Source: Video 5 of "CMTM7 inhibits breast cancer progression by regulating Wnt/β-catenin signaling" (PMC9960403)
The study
The authors raise or lower the level of CMTM7, a MARVEL transmembrane domain protein, in human breast cancer cell lines and test what this does to proliferation, migration, invasion and signalling, in culture and in mice.

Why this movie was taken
It is part of a single-cell time-lapse migration assay. MDA-MB-231 cells (triple-negative breast cancer line) were transfected with siCMTM7-3, one of the siRNAs used to deplete CMTM7. Separate movies show control cells and cells given another siRNA, siCMTM7-2. Cells were seeded in 24-well plates and scanned on a PerkinElmer Operetta CLS system once an hour, 14 h in total. Single panel: cells are grey on black; the paper does not say what dye or imaging mode gives the grey signal. The coloured outlines, dots, lines and arrows appear to be the software's automatic cell identification and trajectories; colours seem only to tell cells apart. No clock or scale bar is visible.

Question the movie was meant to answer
How do individual cells move over these hours when CMTM7 is depleted, and how fast, for comparison with control cells?

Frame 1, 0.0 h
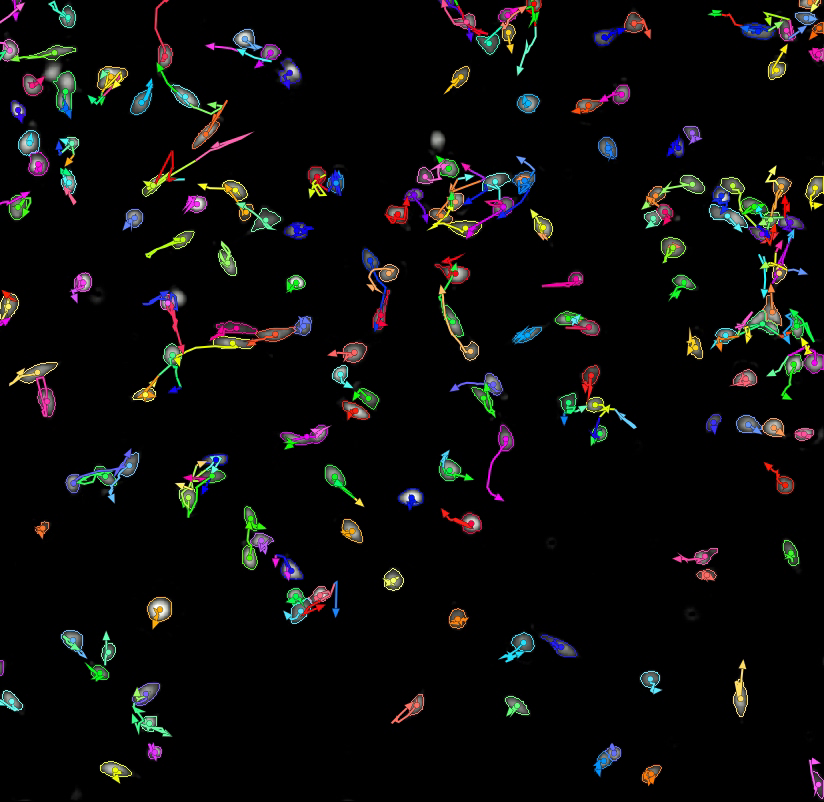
These are MDA-MB-231 cells, a mesenchymal triple-negative breast cancer line whose weak cell-cell adhesion lets cells migrate singly. In such cells, actin polymerization pushes a protrusion forward, integrins anchor it to the substrate, and myosin contraction pulls up the rear. Receptor signalling to Rac, Rho and PI3K sets how often a cell protrudes and how long it keeps its direction. CMTM7 is a four-pass membrane protein; in lung cancer cells its knockdown lowered Rab5 activation, delayed EGFR internalization and increased migration (PMC4747392). Its depletion could likewise prolong surface signalling and alter motility here, but that is a hypothesis, and the effect can only be judged against the control movie.

At the start, the cells are sparse and mostly attached, singly or in loose groups, with ample free substrate and no evident wound or shared direction. Most are compact or oval, and only about one in six is a clear spindle, more than twice as long as wide, so most cells have little visible front-rear polarity yet. A few bright, round ones are probably poorly spread or entering mitosis. The tracks are already drawn, so they probably preview later movement: some cells stay within about a body length, others travel several, in scattered directions. That suggests uncoordinated, heterogeneous motility, although tracks in crowded groups may confuse neighbouring cells.

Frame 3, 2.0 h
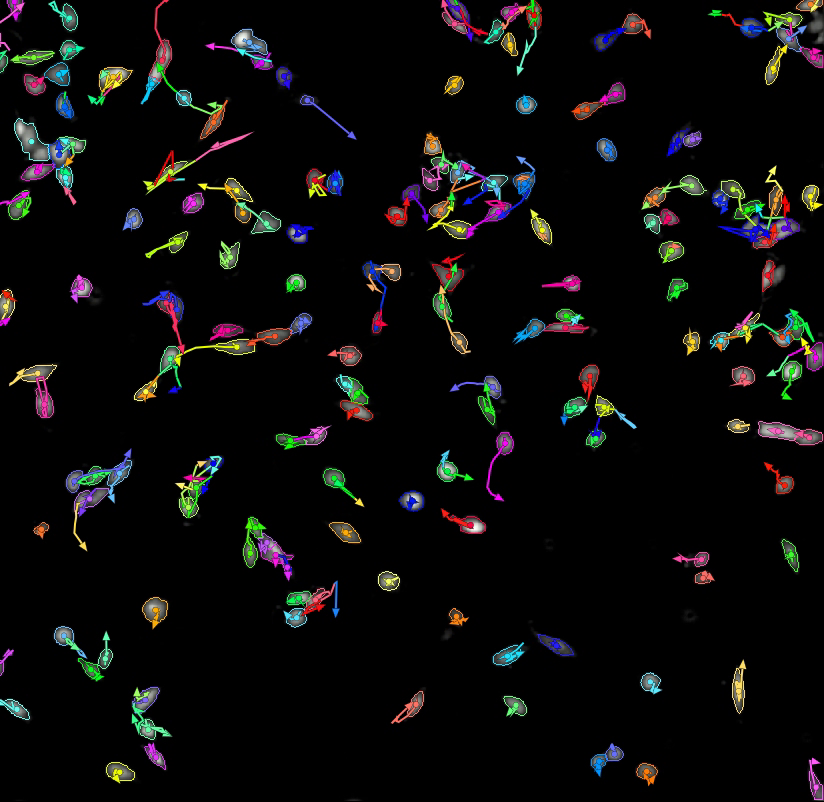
Over these two hours the cells mostly remodel their shape and adhesions without travelling: nearly all isolated bodies shift by less than half a cell length per hour, in no lasting shared direction. Isolated cells whose drawn paths run several lengths still sit near their starts, so their larger moves come later, supporting the earlier reading that the tracks are a preview.

One bright, round cell in the sparse lower-left region loses about a third of its total signal while its outline keeps the same area. It is therefore fading in place, without the broadening expected if it were simply flattening onto the substrate; loss of cell material or of the contrast-giving signal would fit, but the cause is not shown. Another cell enlarges and elongates at 1 h and is compact again by 2 h, consistent with protrusion followed by retraction, likely Rac-driven actin assembly and then myosin contraction, though neither was measured. In the upper left, an oval cell rounds up at 2 h to about half its former area, a shape change expected at mitotic entry but also possible by simple contraction.

New outlined bodies appear beside existing cells, but division, arrival and altered detection cannot be separated at hourly sampling. Where cells touch, outlines merge and tracks change identity, so crowded groups give less reliable speeds. None of this yet shows a CMTM7 effect.

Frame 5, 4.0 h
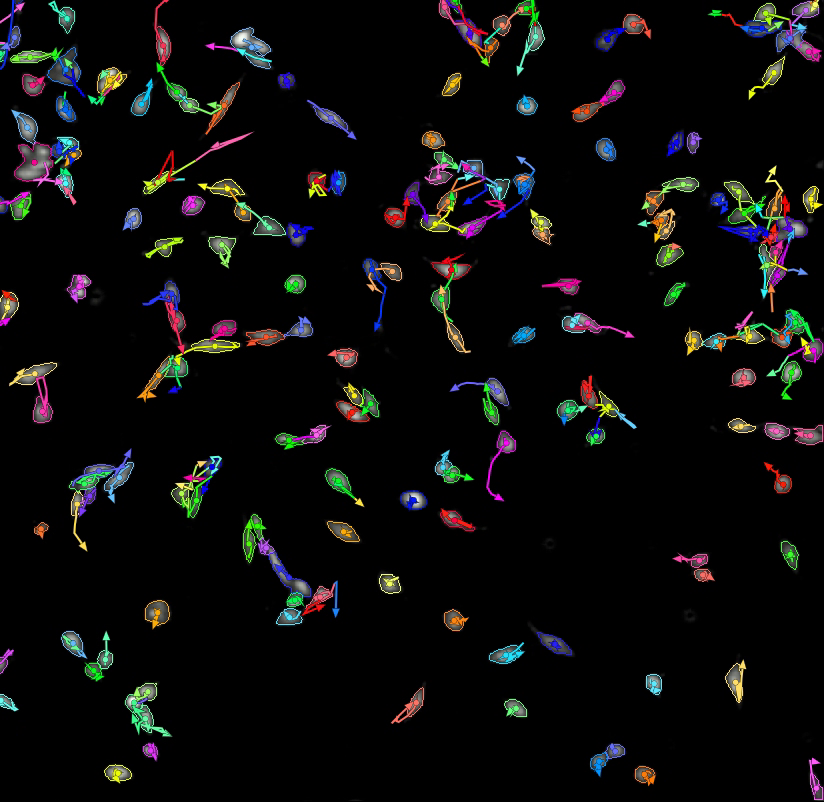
Most cells still reshape on the spot, but several now probably divide and a few polarize or respread. In the upper left, the cell that had rounded up at 2 h elongates at 3 h and is two touching bodies at 4 h. Right of the upper-centre group, a spindle shrinks at 3 h to a compact body of about 60% of its area and is replaced at 4 h by two touching cells. Rounding for about one frame followed by a pair in the same place fits mitosis and cytokinesis, although DNA was not labelled. Just above the persistently round cell, another compact cell gives two smaller, touching bodies with diverging tracks at 4 h, also a good division candidate.

An isolated cell near the upper edge first becomes visible as a small, faint body at 2 h, where only a speck lay at 1 h. It enlarges by 3 h and is a spindle by 4 h, about one compact cell length along its later path. This fits a cell settling or coming into focus, then spreading and polarizing by adhesion-anchored protrusion.

Other bright cells differ in fate. One elongates and dims by 3 h and shifts along its track, probably by re-forming substrate adhesions. Its neighbour stays round and bright throughout, so a normal, roughly hour-long mitosis is unlikely. Travel remains short and without a shared direction, and no CMTM7 effect can be inferred without controls.

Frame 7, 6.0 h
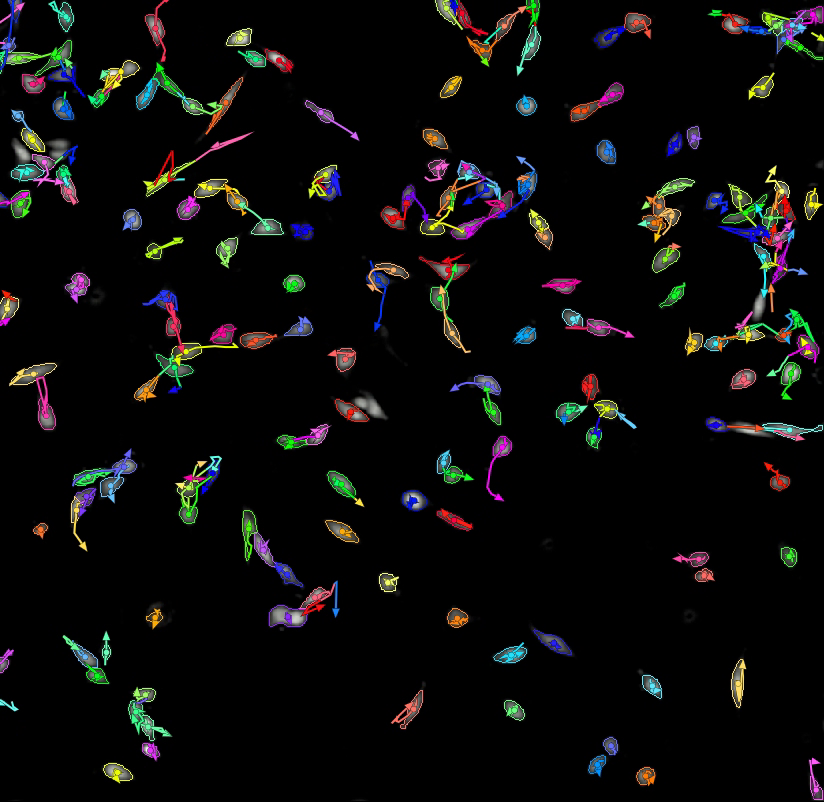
Most cells still remodel in place, but a few now complete a migration step. In the loose group left of centre, a long spindle shortens by 6 h as its body shifts nearly a cell length along its track. This fits rear retraction, probably driven by myosin as trailing adhesions release. The isolated upper spindle is compact at the far end of its path at 5 h; at 6 h a spindle lies back about where it was at 4 h, under a new track. No cell remains at the far end, and the only close neighbour had faded to a dim spot, so polarity reversal is likelier than replacement.

Near the right edge, three cells in a row shift the same way, and two stretch along their shared line, perhaps through contact or a common adhesive path. This is local order, not a population-wide direction.

The round, bright cell remains rounded, further against normal mitosis. The lower-left cell that has been fading since the start now loses most of its remaining signal: by 6 h it is a small, dim body with about a sixth of its first brightness. Progressive loss ending in collapse fits dying better than flattening or a passing retraction, though no death marker was used. Several bright crowded cells lose outlines, so missing tracks do not mean lost cells.

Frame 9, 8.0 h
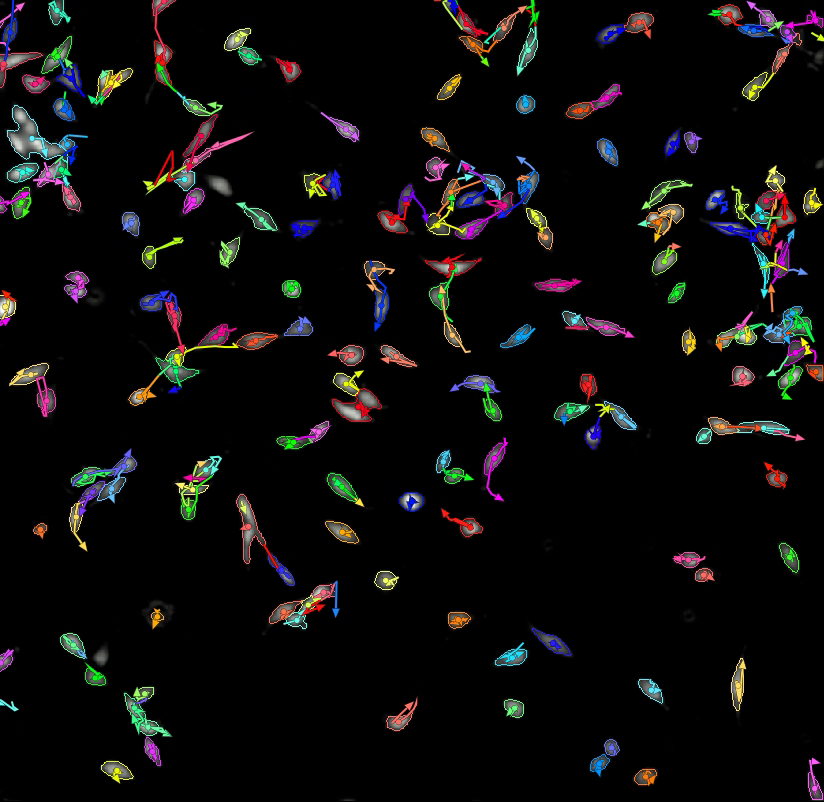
Some cells now carry out fuller migration steps, while most still only change shape. In the upper left, a long spindle already has a faint, thin process ahead of it at 6 h; this lengthens and thickens at 7 h, and by 8 h a spindle body lies along that line, over half a body length further on. This order fits protrusion and adhesion first, then contraction bringing the body forward, though its track changes identity. Nearby, the isolated upper spindle advances steadily along its new path with a tapered shape, so it is persistently polarized again. A central cell instead shortens by withdrawing the end facing its later path, probably resetting polarity before it turns.

The three-cell row shifts together and its leading outermost cell compacts and parts from the others, so their alignment does not require stable junctions. Below the left-centre group, a bright two-lobed body resolves into separate smaller cells. Several separate cells stood there at 3–4 h before touching, so neighbours moving apart is likelier than division. The pairs that formed at 4 h remain two bodies each, which supports reading them as daughter cells.

The persistently round cell is unchanged. The shrunken lower-left cell gains a faint surrounding ring, possibly a dying cell with spread remnants, or one lifting off.

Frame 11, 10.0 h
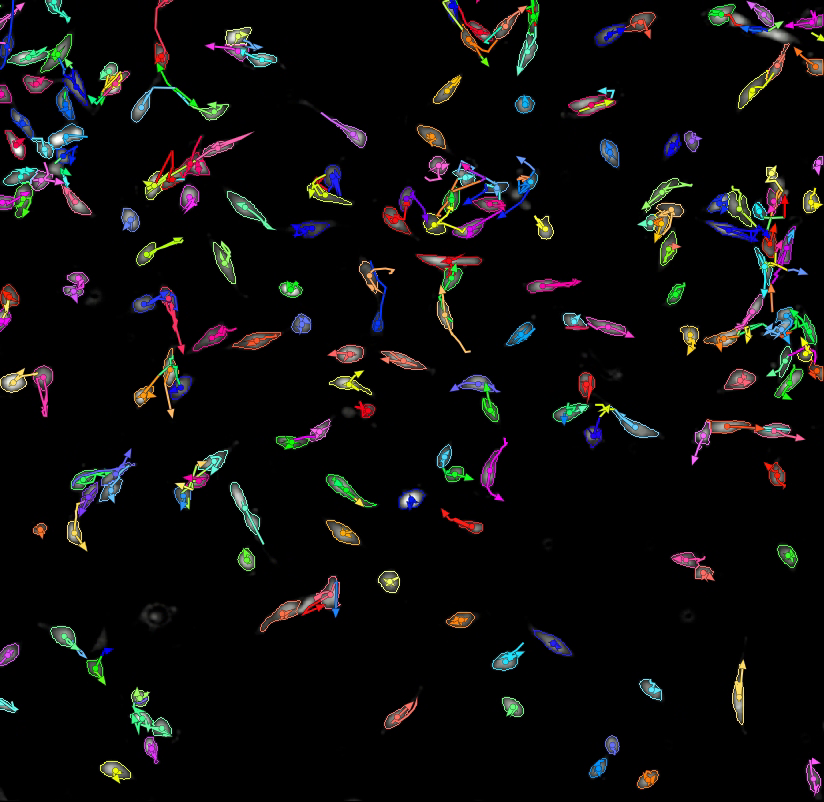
Several cells now finish short migration steps, while contacts between cells form and break. In the upper left, a single cell holds still until 9 h, when it stretches a process toward its two neighbours; by 10 h a body lies about a body length nearer them, with a faint process behind it. This fits forward anchorage, then abrupt release of rear adhesions, leaving a tail. A spindle to its lower left and one cell of the four-cell cluster right of centre advance more gradually, consistent with continuous coupling of front and rear. In the lower left-centre group, a cell that stood apart at 8 h moves about a body length per hour along a line toward its neighbour and touches it by 10 h.

In the three-cell row, two cells merge under one bright outline at 9 h and are separate again at 10 h, probably sliding over each other without stable adhesion.

Left of centre, two touching bright cells sharing one outline are replaced at 10 h by two small, dim, round spots, while cells beside them stay sharp. Rounding, detachment or a local focus change could each do this, and a single hourly frame cannot tell which. The shrunken lower-left cell now shows a clearer ring and has lost its outline, strengthening the dying or lifting-off reading. The bright round cell remains in place, slightly less round. No CMTM7 effect can be separated from this variability without controls.

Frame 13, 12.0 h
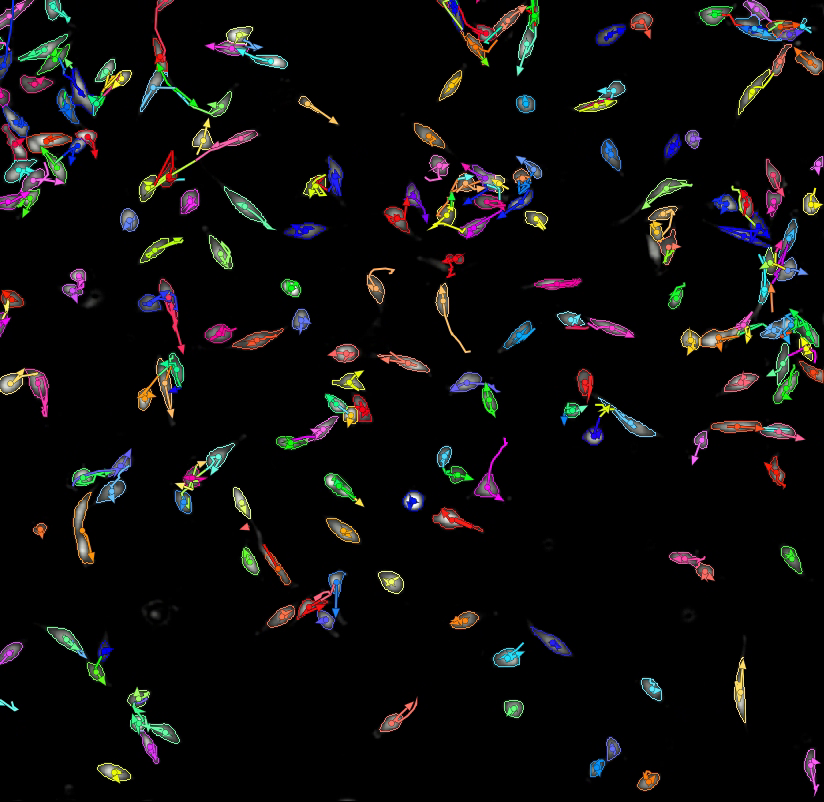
Cells now reverse, contract and part from neighbours more than they make long advances. The isolated upper spindle retreats about a body length along its trailing process by 11 h and a little further by 12 h. This fits front–rear polarity switching onto an already anchored tail, though its track changes identity.

Lower down, the two aligned cells that had met at 10 h separate again at 11 h, and by 12 h a thin strand runs between them. They were already distinct at 8–9 h and neither rounds up, so two cells pulling apart is likelier than division. Left of the persistently round cell, a spindle contracts at 11 h to about half its area and by 12 h is longer again with a bright body at each end. This fits mitotic rounding followed by early cytokinesis, although contraction and re-extension remains possible.

The dim remnants left of centre are replaced by larger bodies at 11 h, which argues against death; temporary rounding, defocus or arriving neighbours could explain this. The persistently bright, round cell is fully round again. In the four-cell cluster, the left cell loses its tapered end and halves its area at 12 h, possibly entering mitosis, while the lower cell stays bright and round. The lower-left ringed body fades further.

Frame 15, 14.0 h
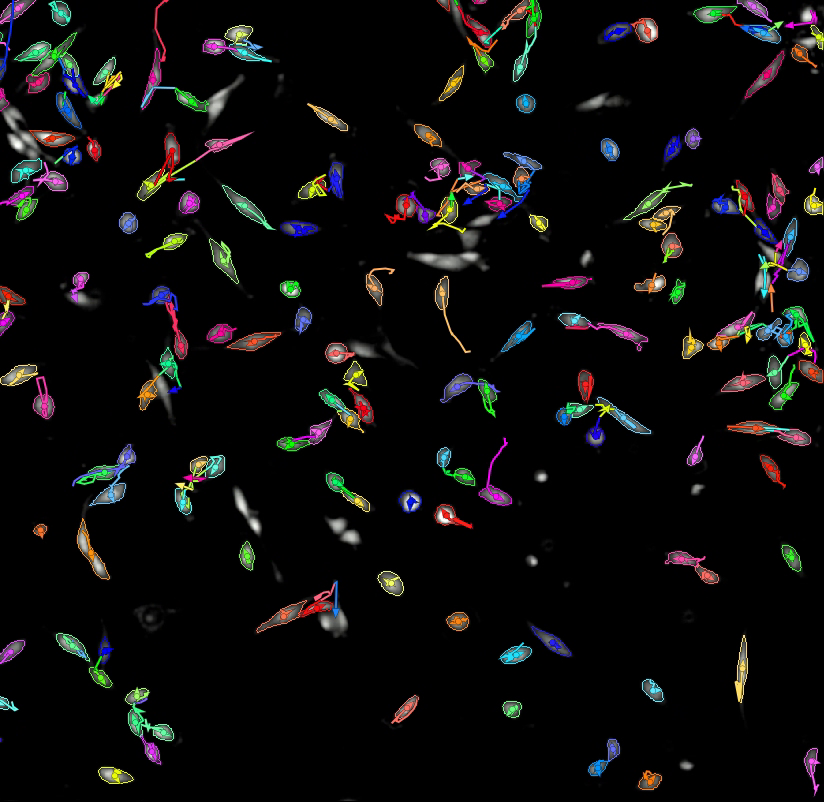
Cells now mix short migration steps with rounding, and several probable divisions appear. Below centre, a spindle compacts by 13 h to under half its area and is replaced at 14 h by two bright, touching bodies. The spindle just above it, which contracted at 11 h, is two bodies at 13 h and 14 h, one round and one elongated. In the four-cell cluster, the left cell that compacted at 12 h is two touching bodies at 13 h, one rounding and the other tapering by 14 h, while the lower, bright cell stays round. Rounding followed by a lasting pair in the same place fits mitosis and cytokinesis, though the newest pair has only one frame of support. Beside the persistently round cell, an elongated neighbour becomes bright and round by 14 h, probably entering mitosis or losing adhesion.

At the lower right, a spindle's body moves into its leading process and now trails a thin tail, fitting forward anchorage and rear contraction. The isolated upper spindle re-extends and advances again, so its polarity is reversible. The lower strand-linked cell stays extended at 13 h, then by 14 h lies beside its partner again, about two body lengths back along the strand, with a faint remnant where it had been. Release of one anchored end and recoil along the other would produce this.

Small bright bodies appearing on bare substrate are probably drifting debris or detached cells. Many bright cells lack outlines, limiting speed estimates, and any CMTM7 effect still requires controls.

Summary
These CMTM7-depleted cells move singly on open substrate, probably by actin-driven protrusion, integrin anchorage and myosin-driven rear retraction, though none of these was labelled. From 0 to 4 h most cells remodelled in place, while a few compact cells polarized into spindles. From 4 to 10 h some completed steps: a thin process extended first, the body followed along it, and a tail sometimes remained, as in the upper-left spindle at 7–8 h. Between 10 and 14 h reversals became clearer, and clear spindles (over twice as long as wide) rose from about a fifth of separate bodies in the first hours to about two fifths at the end. Cells in loose groups touched, overlapped and parted without forming lasting sheets, as expected for weakly cohesive mesenchymal cells. No shared direction emerged. Several cells probably divided: at least three gave pairs at 4 h and three more between 13 and 14 h, most after one compact, roughly half-area frame. One lower-left cell faded from the start, collapsed by 6 h, then left a ringed remnant, probably dying. The apparent loss of two cells at 10 h was not sustained.

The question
The movie answers the question partly. Depleted cells move individually, intermittently and without common direction. The typical isolated cell shifts only about 0.13 body length per hour, and about one step in ten exceeds half a body length. Of 26 isolated cells that could be followed throughout, about four fifths ended within one body length of their start, though cells that can be followed this long are biased toward slow ones. A minority step about a body length in an hour or two, and some reverse (10–12 h). Speed cannot be given in micrometres per hour without a scale, and identity swaps in crowded groups make the longest tracks doubtful.

Beside the paper's control movie, these cells are more mobile: hourly shifts there are about 0.05 body length, and in the siCMTM7-2 movie about 0.12. Both siRNAs thus point to faster movement after CMTM7 loss, as reported for lung cancer cells (PMC4747392). This is one field per condition, however; the control cells look larger and more clustered, knockdown is not shown, and small outline changes count as movement. The comparison is suggestive rather than proof.

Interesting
First, cells shuttle along one axis: the upper spindle advances by 10 h, retreats by 12 h and advances again by 14 h; the lower-right one also goes back and forth; and a cell left of and below centre joins its neighbour at 10 h, leaves, and returns along a strand at 14 h. Cells may reuse their tails or deposited matrix as tracks. I am moderately sure of the movement, despite identity changes, and unsure of the cause. Imaging every few minutes with actin and fibronectin labels would test it.

Second, one bright, round cell near the centre stays nearly in place for 14 h, far too long for normal mitosis, while the cells that did give pairs were compact for only about one frame. It could be arrested, poorly adherent or dead. Persistence is clear; cause is not. Histone and caspase reporters would separate these options.

Third, cells elongate over the movie. The siCMTM7-2 cells do the same (clear spindles about a quarter, rising to nearly a half), whereas the control stays near one third. Late spreading after seeding could still explain it if the larger control cells had already spread; altered receptor or adhesion signalling from depletion is the alternative. I am fairly sure of the trend and unsure of its cause. Replicate fields at matched density and time after seeding, with siRNA-resistant CMTM7 rescue, would test it.

